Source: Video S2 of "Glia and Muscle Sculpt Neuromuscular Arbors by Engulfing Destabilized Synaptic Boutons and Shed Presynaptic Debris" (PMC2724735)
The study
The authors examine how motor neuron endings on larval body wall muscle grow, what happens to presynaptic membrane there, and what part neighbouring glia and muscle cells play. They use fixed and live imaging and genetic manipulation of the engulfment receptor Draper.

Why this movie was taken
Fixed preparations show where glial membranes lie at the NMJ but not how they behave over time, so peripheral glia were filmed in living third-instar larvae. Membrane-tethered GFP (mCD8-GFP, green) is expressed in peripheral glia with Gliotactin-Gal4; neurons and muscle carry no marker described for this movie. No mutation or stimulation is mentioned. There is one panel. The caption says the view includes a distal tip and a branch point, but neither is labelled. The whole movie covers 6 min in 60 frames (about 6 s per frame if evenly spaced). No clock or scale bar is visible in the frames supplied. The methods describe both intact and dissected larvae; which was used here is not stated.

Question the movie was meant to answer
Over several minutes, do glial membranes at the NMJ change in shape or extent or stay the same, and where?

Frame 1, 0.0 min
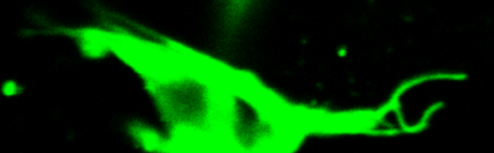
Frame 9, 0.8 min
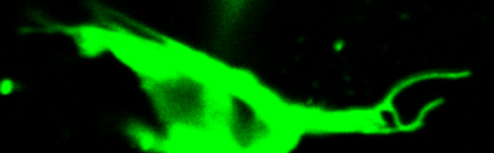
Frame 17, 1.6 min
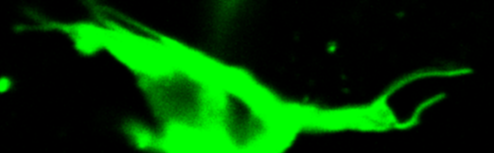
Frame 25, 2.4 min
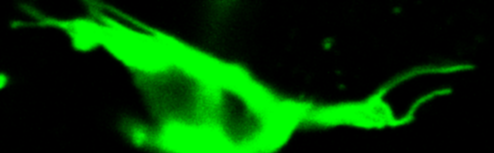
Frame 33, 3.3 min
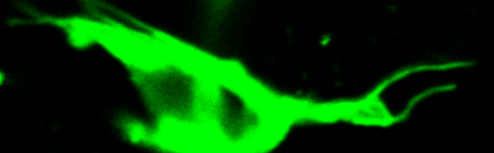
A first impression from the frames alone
The hooked process adds length beyond its bend, which argues against uniform stretching. On the sheets the steep rise near the base of the hooked process moves back about as far as the surrounding faint puncta and the sheet, so it is nearly fixed in the tissue. The tip advances steadily, and almost all new length lies beyond the bend as a long, level segment. Uniform drawing-out to about 2.3 times the length should carry the bend outward too. This weakens the earlier idea that the process is simply stretched, and favours growth near the tip with membrane supplied from the base or by insertion. The dimming along its length would then mean the shaft is thinning or moving out of plane while the tip is fed. The bend also softens with time, so it is an imperfect landmark.

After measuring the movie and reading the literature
Glial finger lengthens at its tip, shaft fixed
In one living fly larva, a thin glial finger near a nerve-muscle contact more than doubled in visible length in six minutes by advancing at its tip, while the bend in its older part stayed put relative to nearby spots in the tissue.

A glial membrane sheet in a living larva sends out two thin processes. The lower one is hooked: it leaves the sheet, rises steeply, then runs level to a free tip. Is it drawn out along its whole length, or does it extend at its end? Limits first: this is one process in one animal, without a z-stack, a bleached mark or a cytoskeletal marker, so mechanism is untested.

The specimen drifts by about 27 px left and 19 px up, so I placed each frame in the coordinates of two neighbouring puncta, whose spacings to each other and to a third hardly change. There the process superimposes on itself within about 1 px on average. The bend stays within 2-3 px whichever punctum is used. Hook bottom to bend measures 17.6 px early and 17.7 px late; bend to tip grows from 26 to 73 px. The same measurement on a synthetically stretched path puts the bend at 39 px. The step from thick base to thin shaft recedes basewards rather than moving outwards. The observation is confirmed for 1 of 1 hooked process.

The second, upper process also extends distally by about 29 px while a brightness step on it stays in place in most frames, but its shaft shifts sideways. I count it as a partial repeat.

Focus changes, with steps near frames 31 and 47, yet the tip advances steadily through them. A process sliding into focus is unlikely but not excluded. Material sliding inside a fixed curved track is the main surviving rival. Brightness texture along the shaft stays put over long intervals, but the membrane label can diffuse, so texture marks calibre or depth rather than molecules, and short segments do not discriminate.

The reader's membrane-supply argument is not settled. Old shaft signal halves while total signal stays nearly constant, as redistribution or stretch would give; between focus steps the total rises instead, as net addition would give. Focus, bleaching and saturation forbid a choice.

The source paper already reports gliopod extension 'at the distal tip' in the legend, without measurement; the figures opened (4, 5, S2) do not show this movie. Tip growth is the textbook mode for filopodia. A later study found little net change in glia over an hour. What remains new is a small measurement: fixed bend, distal addition, in one fly glial process.

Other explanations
1) Uniform stretching of the whole process: about 3%; for: near-conserved total signal and dimming shaft; against: bend, thickness step, texture and synthetic control. 2) Material sliding or stretching inside a fixed curved groove: about 10%; for: shape alone cannot exclude it, membrane label diffuses, no bleached mark; against: thickness step and texture do not move outward. 3) Pre-existing process coming into focus with z drift: about 6%; for: drift in x and y, focus steps, unknown depth; against: steady advance, tip shifts at focus steps of at most about 2 px per frame, old and new parts visible together. 4) Only tissue moving past a stationary tip: under 1%; the tip moves +24 px in the raw frame while tissue moves -27 px.

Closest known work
Nearest: PMC2724735 (opened), same movie, already reports gliopod extension 'at the distal tip'; what is left as new is the measurement that the bend stays fixed and that added length is distal, in one process. PMC3362601 (opened): live glial processes at this NMJ compared at 0 and 60 min; processes expand, retract or stay, no net area change; no minute-scale tracking of shaft against tip. PMC6689027 (opened, passages): states that filopodia grow by actin polymerisation at the tip; tests pulled filopodia of cultured cells; same mode of growth, different cell, no fly glia. PMC3337222 (opened, passages): membrane is added preferentially at the growth cone at the distal tip of axons; neurons. PMC5651867 (not opened, abstract only): multi-cycle filopodial elongation starting from the tip.

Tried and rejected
Phase correlation of the sheet as tissue frame: it underestimates drift because the sheet is saturated and changes shape. Puncta 'left', 'edge', 'mid' lost lock; 'top' left the field after about frame 41. Fork as start point: found in only 6 of 10 sampled frames because the sheet fills in. Upper process as full replicate: shaft moves sideways and blurs; its fixed step has outlier frames. A thickening on the upper process that seems to move basewards was not pursued. Texture test in short segments between focus steps does not separate static from stretch well. Thinning as proof of membrane redistribution: rejected, confounded by focus, bleaching and saturation.

